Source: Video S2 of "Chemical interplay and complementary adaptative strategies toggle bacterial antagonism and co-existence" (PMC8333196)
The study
The authors grow Pseudomonas chlororaphis PCL1606 (Pcl) and Bacillus amyloliquefaciens FZB42 (Bamy) as neighbouring colonies on agar, and use mutants, metabolomics and time-lapse microscopy to study how the two species affect each other.

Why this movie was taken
It pairs Bamy with a Pcl mutant, ΔGacS, lacking GacS, a member of the environment-sensing GacA-GacS two-component system. Two colonies are side by side in one field; the legend does not say which is on the left. Imaging is unlabelled brightfield (DIC illumination) on an inverted microscope, 4x objective, stitched from tiles, at 28 °C, typically one image every 20 min. The medium is probably King's B agar. The printed clock reads hours:minutes, about 00:40 to 114:00 (partly cut off). The scale bar is unlabelled; bars in comparable figure panels are 2 mm.

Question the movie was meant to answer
How do the two colonies grow and affect each other when Pcl lacks GacS?

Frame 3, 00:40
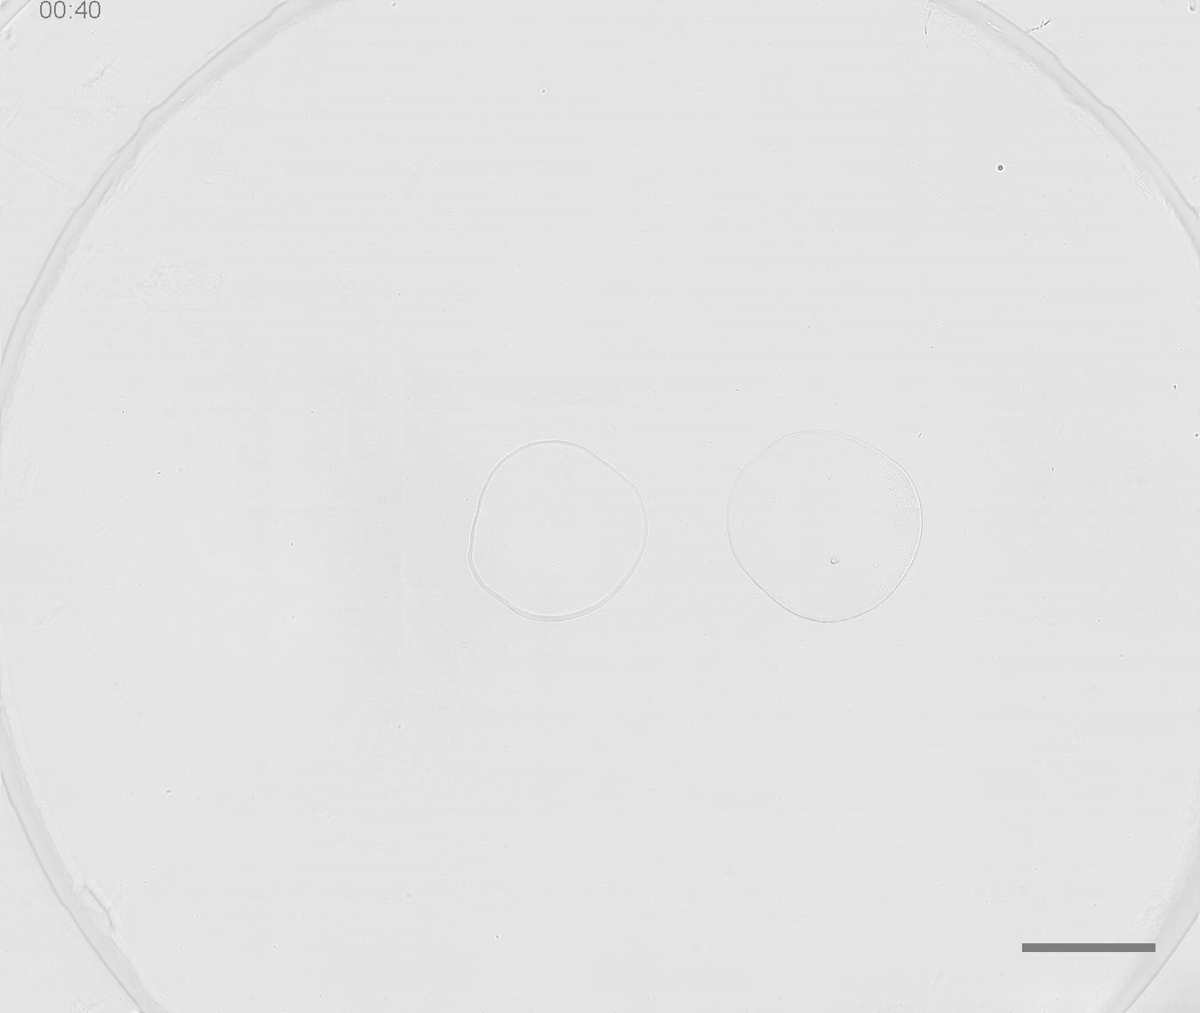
Two founding populations have just been placed on nutrient agar and have not yet built visible colonies. Each is a nearly transparent patch bounded by a faint rim, probably where the drying drop left cells or residue at its edge. Unlabelled cells show only once they are dense or thick enough to bend or block light, so the clear patches point to a thin layer, with cells probably still adjusting to the surface or in their first divisions.

One patch is Bamy, a Gram-positive rod that in other work spreads on surfaces, secretes matrix and lipopeptide and polyketide antibiotics, and sporulates when starved. The other is Pcl ΔGacS; nothing here tells them apart. In pseudomonads, the sensor kinase GacS activates GacA, which drives small RNAs that titrate Rsm repressor proteins, releasing translation of antibiotic and exoenzyme genes as the population becomes dense. Without GacS, Pcl should still grow but make much less of this chemical arsenal.

The patches are similar in size and separated by bare agar, roughly 1 mm if the bar is 2 mm. Nutrients and secreted molecules can diffuse across that gap well before cells meet. The experiment asks whether Bamy is still held back, or instead advances on its disarmed neighbour.

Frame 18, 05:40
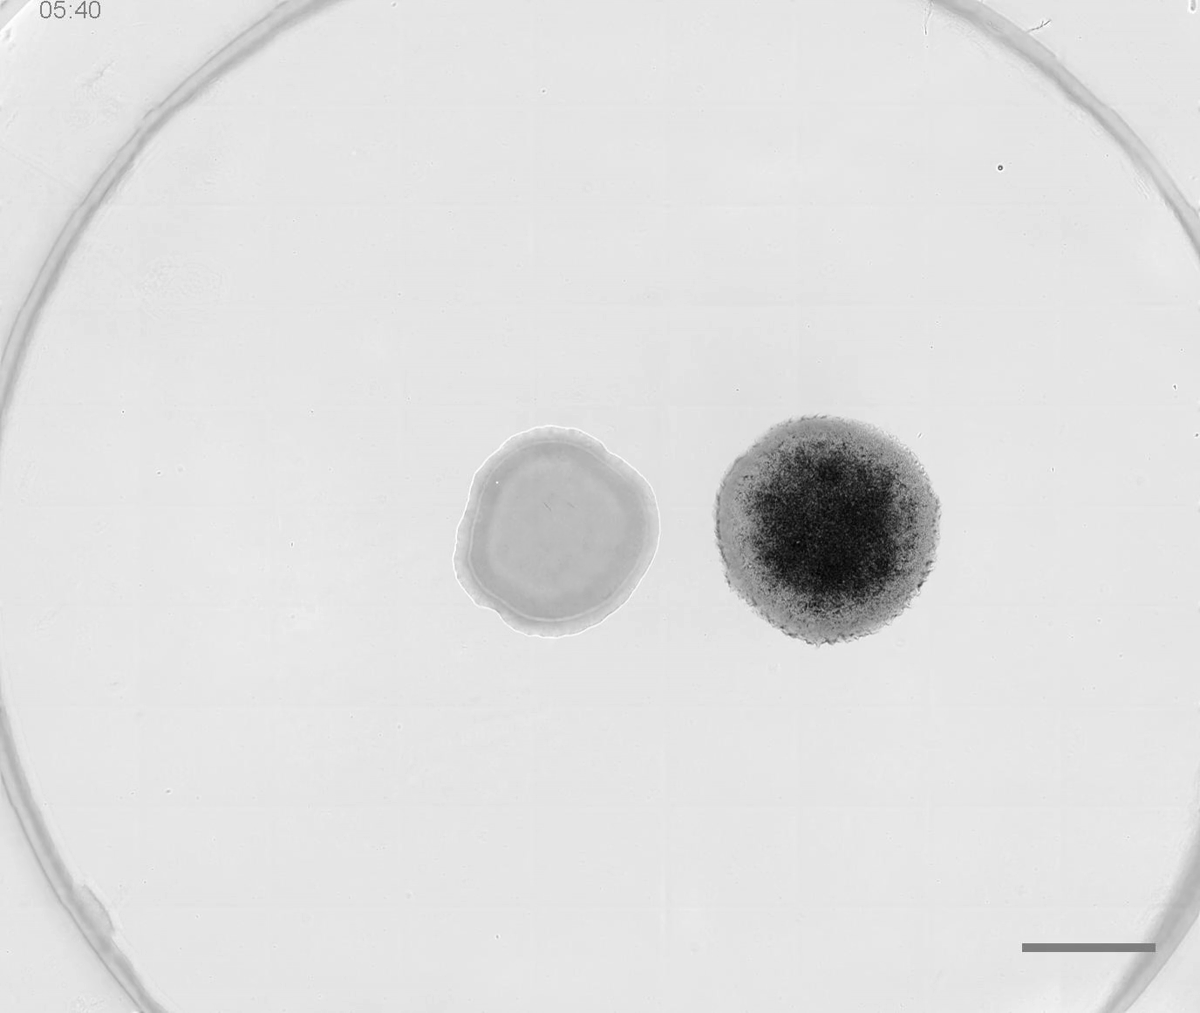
Both populations are now dividing fast and turning from thin films into colonies, but they build them differently. The colony on the left fills in early: a fine grain, probably microcolonies, appears by 01:20 and merges into a smooth, translucent sheet by 02:20. The one on the right thickens at its rim and at scattered foci, which darken from about 03:20. Between 04:40 and 05:40 these are overtaken by a dense, granular core with a ragged edge.

Without pigment needing to be invoked, piled or bundled cells would scatter enough light to look this dark. Bacillus cells often stay linked in chains that buckle and stack within matrix, so the granular colony is probably Bamy and the smooth one Pcl ΔGacS, whose separate rods would pack evenly.

Both edges begin to advance noticeably only late in the interval, narrowing the gap by about a third. Facing and outer edges move similarly, so neither colony visibly restrains the other yet.

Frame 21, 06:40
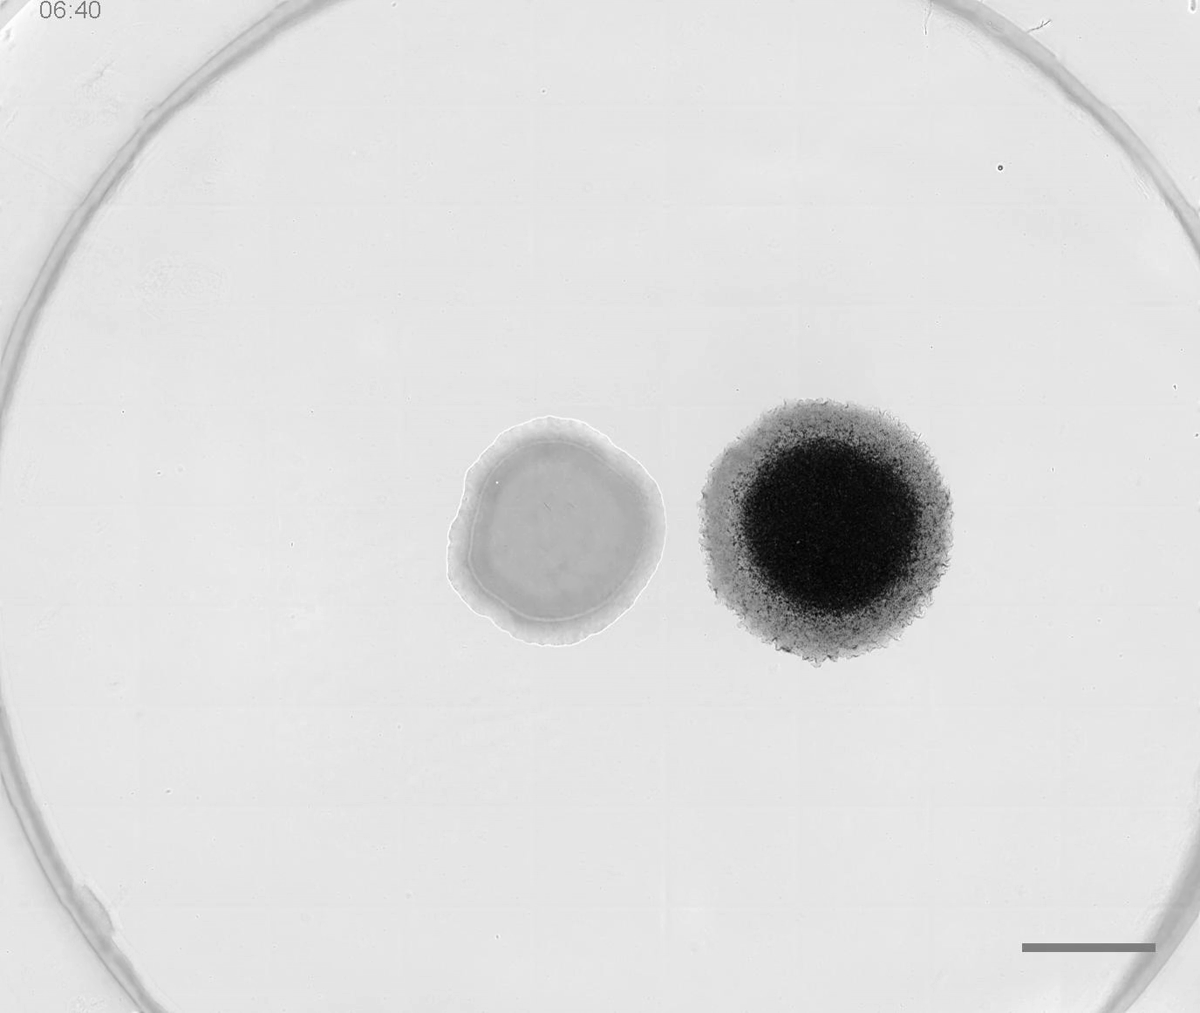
Both colonies are now expanding outward, but the granular one, probably Bamy, is advancing about twice as fast. Its edge moves roughly 0.25 mm in the hour, against about 0.1 mm for the smooth colony (if the bar is 2 mm), so it closes most of the lost gap, now about 0.5 mm.

The granular colony's scattered dense patches have fused into one opaque disc, about as wide as the neighbour's original drop outline. The founding population is probably stacking and packing there, while a thinner layer spreads over fresh agar. Its margin has grown more jagged, with small curled projections, as expected if linked cells elongate and buckle. That strengthens the Bamy assignment without proving it.

The smooth colony also extends a thin skirt beyond its old rim, with a gently scalloped edge. Each colony's facing and outer edges still advance about equally, so any compounds crossing the gap are not yet visibly slowing either one.

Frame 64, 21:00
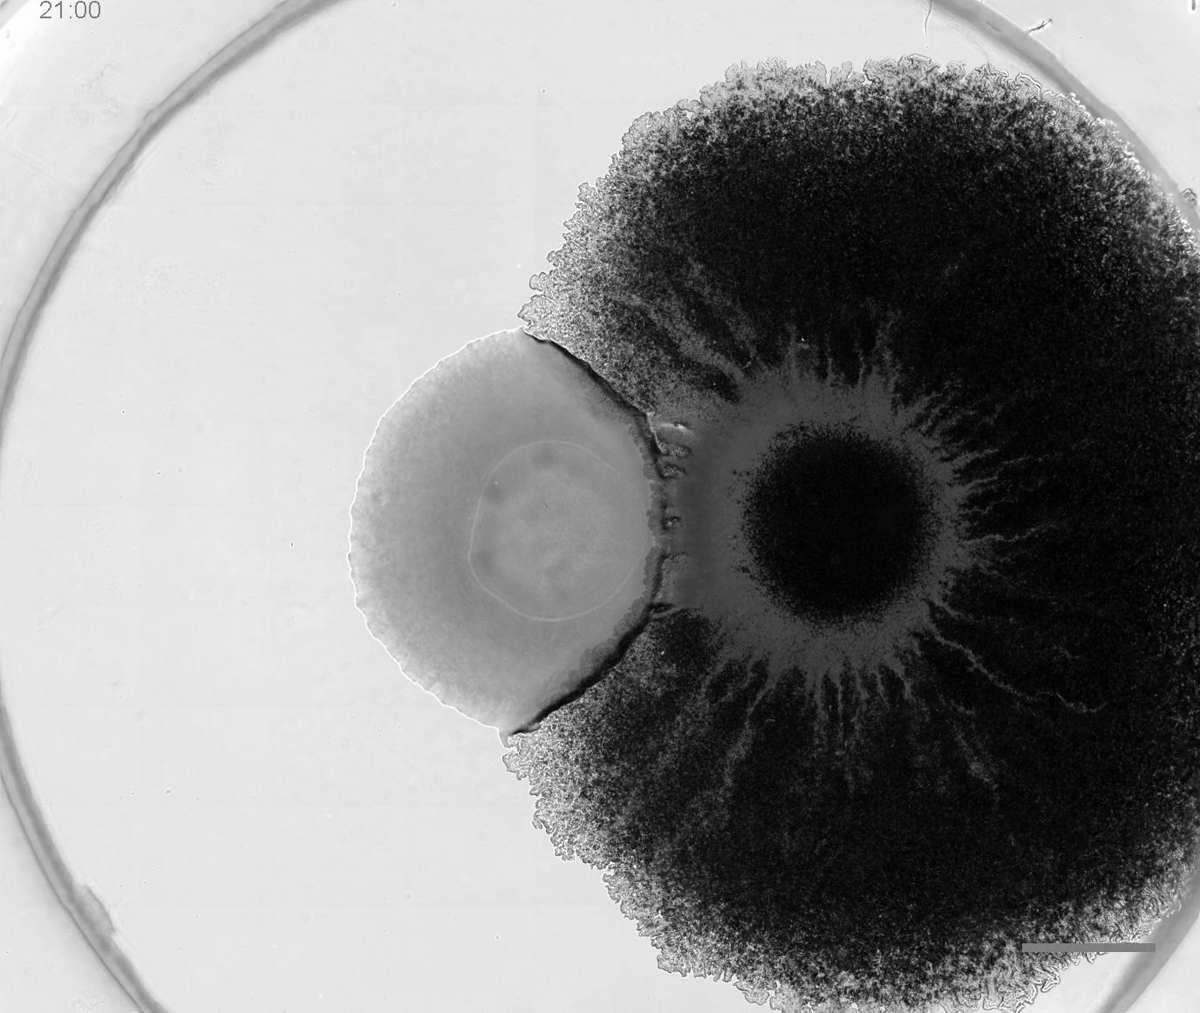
The two colonies touch at about 09:00, and the granular one, still probably Bamy, then races across open agar and around its neighbour's flanks. Its outer edge speeds up from roughly 0.2 to about 0.5 mm/h by 16:20, consistent with active surface spreading. Probable Pcl ΔGacS keeps to about 0.1 mm/h on its free side.

Their facing fronts barely move, but the border does not stay simple. From about 15:00-17:00 a thin scalloped band appears on Pcl's side of the contact, first facing Bamy's core and then along both flanks; by 21:00 its lobes are distinct and reach roughly 0.2 mm into the smooth colony. Bamy may be starting to grow into or over its neighbour, as weaker Gac-controlled defences would allow, though altered or piled Pcl cells could look similar without a strain label. The rest of Pcl shows no obvious clearing.

Around 11:20, Bamy starts building a thicker layer outside its first skirt, leaving a paler ring with radial streaks that hardly changes afterward. Growth has probably shifted outward to fresh nutrients. Facing Pcl, that thin zone reaches the border and never thickens, suggesting shared nutrient depletion, inhibitory metabolites, or both. The dark contact line, lengthening as the flanks meet, may be piled cells, though a steep edge could also refract light.

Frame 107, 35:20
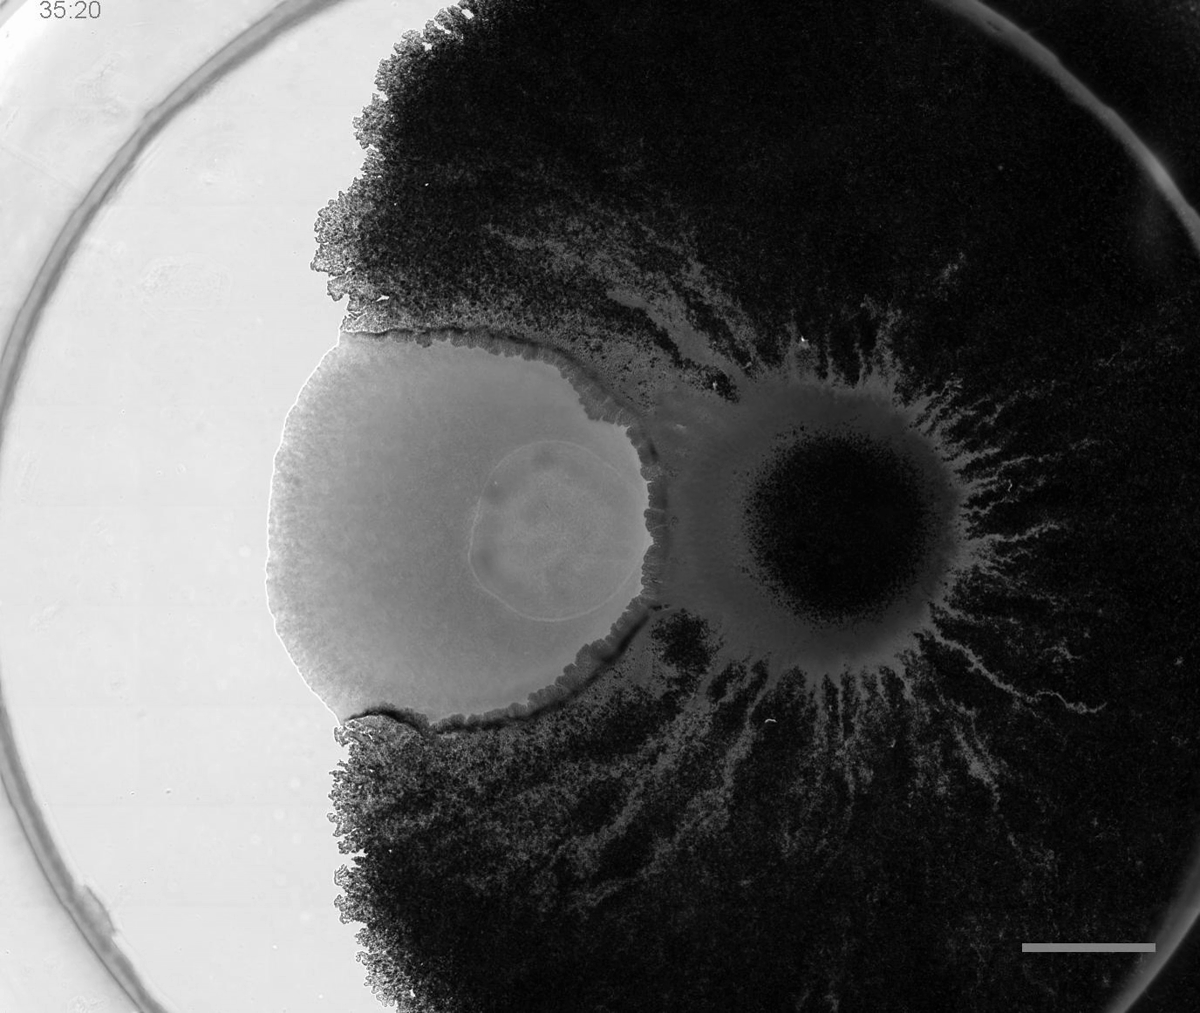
The scalloped band at the border keeps growing into the smooth colony, probably Pcl ΔGacS, mainly along the flanks. It widens on the upper flank from about 23:20 and follows the contact as it lengthens, reaching about 0.3-0.5 mm in places by 35:20; facing Bamy's core it gains much less. Its rounded lobes point into Pcl, which fits Bamy growing into or over its neighbour, but piled-up or altered Pcl cells remain possible. The rest of Pcl stays smooth, with no visible lysis.

Bamy still outflanks it, but beside Pcl its front slows from roughly 0.3 to 0.15 mm/h, while Pcl's free edge holds near 0.09 mm/h. The dense layer catches up with Bamy's thin margin, suggesting cells are accumulating faster than the front spreads, perhaps because nutrients or surface moisture are falling or Pcl products are diffusing outward.

Bamy's radial streaks barely change, but the pale zone around its founding core is no longer static. From about 28:00 it darkens into a partial ring on the sides away from Pcl, passing about a third less light by 35:20. Older cells there are probably remodelling, perhaps through renewed growth or matrix build-up.

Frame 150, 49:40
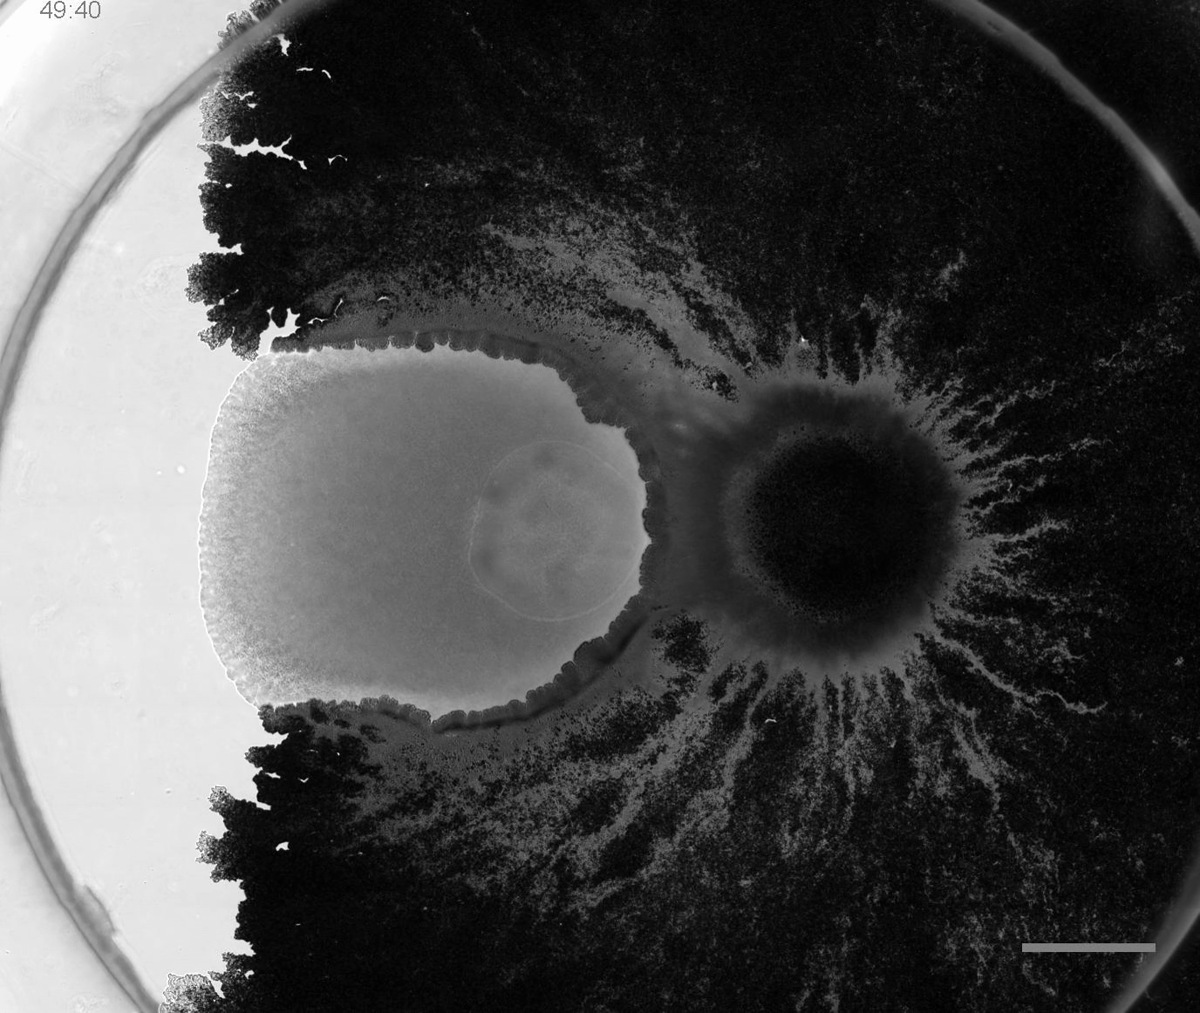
Bamy, still the probable outer colony, is now confining Pcl ΔGacS more than overrunning it. The lobed band follows the flanks as they lengthen, but facing Bamy's core its lobes have hardly moved since 35:20. This weakens my earlier idea of progressive invasion: the band may be limited ingrowth, or altered Pcl cells at contact. Pcl scarcely widens between the flanks and grows mainly forward, at about 0.07 mm/h.

Bamy's leading front slows from nearly 0.2 to about 0.1 mm/h, becoming dense almost to its edge. Its lobes leave narrow agar clefts unfilled, one beside Pcl's advancing corner, as depletion, drying or inhibitory products might cause. Along both flanks, Bamy's dark granular growth also gives way to a smoother, paler strip. Cells may be thinning or reorganising there; residual Pcl metabolites are one possible cause, but lysis is not resolved.

Around Bamy's old core, the dark ring finishes forming by about 46:00 on the sides away from Pcl and is still deepening toward the border. This remodelling, perhaps matrix build-up or renewed growth, thus comes later on the side nearest Pcl.

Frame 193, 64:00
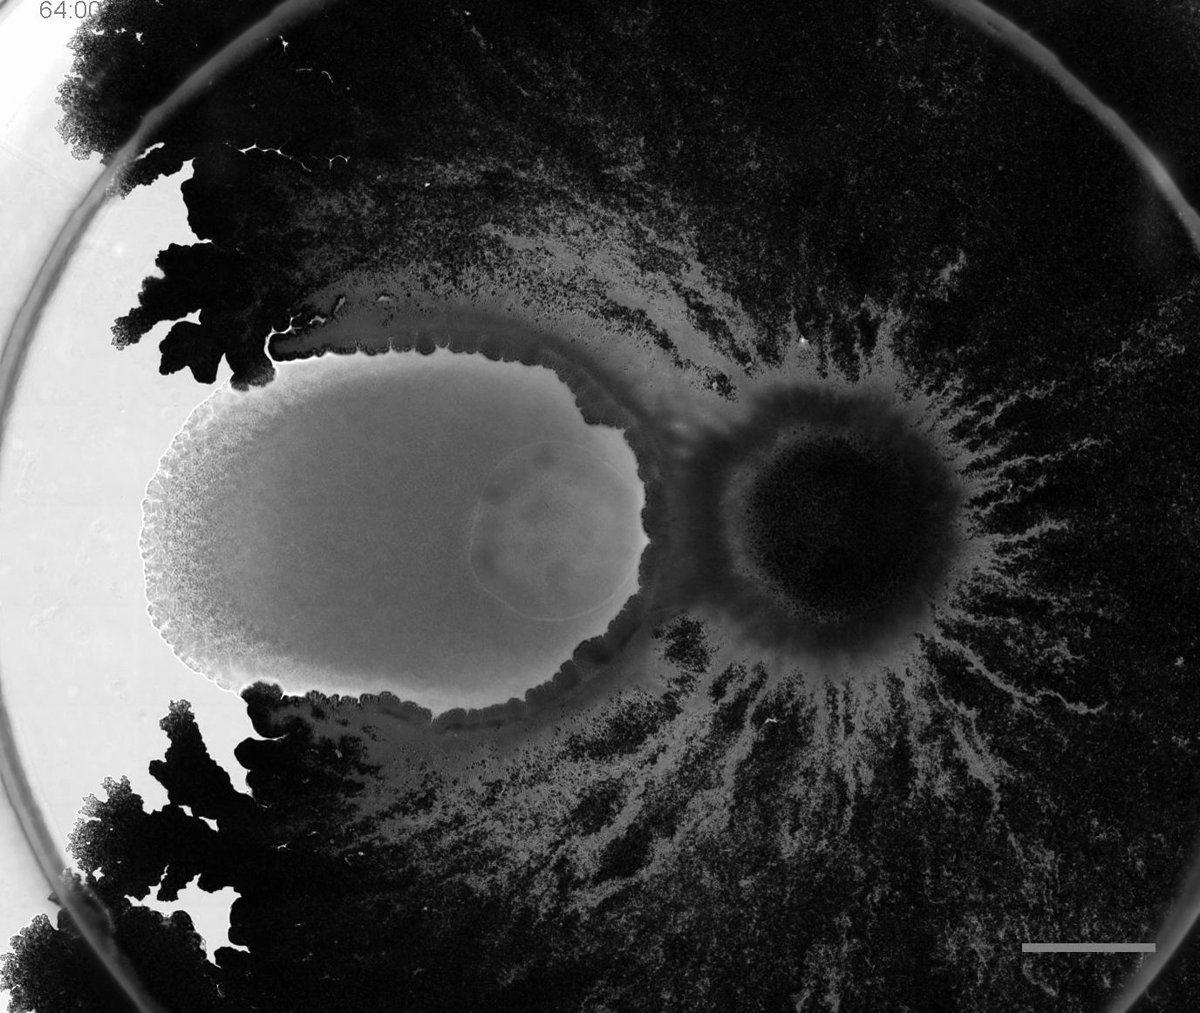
Bamy, still the probable outer colony, now spreads as separate branches, and slows most beside probable Pcl ΔGacS. Far from Pcl its lobes advance about 0.17 mm/h (if the bar is 2 mm), but those nearer manage roughly 0.08-0.13, and growth at the contact corners creeps. My earlier 0.1 mm/h therefore does not describe the whole front, and general drying alone fits poorly. Nutrients drawn down by both colonies, or residual diffusible Pcl products, could produce this gradient. Branch tips stay thin and granular while cells fill in behind them; clefts deepen and an agar pocket stays uncolonised, as expected when growth depends on locally limited nutrients or moisture.

Pcl shows the reciprocal pattern: its broad free front becomes a tapered dome, advancing about 0.06 mm/h at the centre and least near Bamy. Its margin grows more scalloped and its interior slightly denser. The lobed border lengthens at the corners but otherwise barely moves, favouring mutual restraint over invasion.

Inside Bamy, the core and radial streaks barely change, but the pale strips along both flanks of Pcl widen and pass nearly half as much light again. Their cells are probably thinning, dispersing or losing material there, though no lysis is resolved.

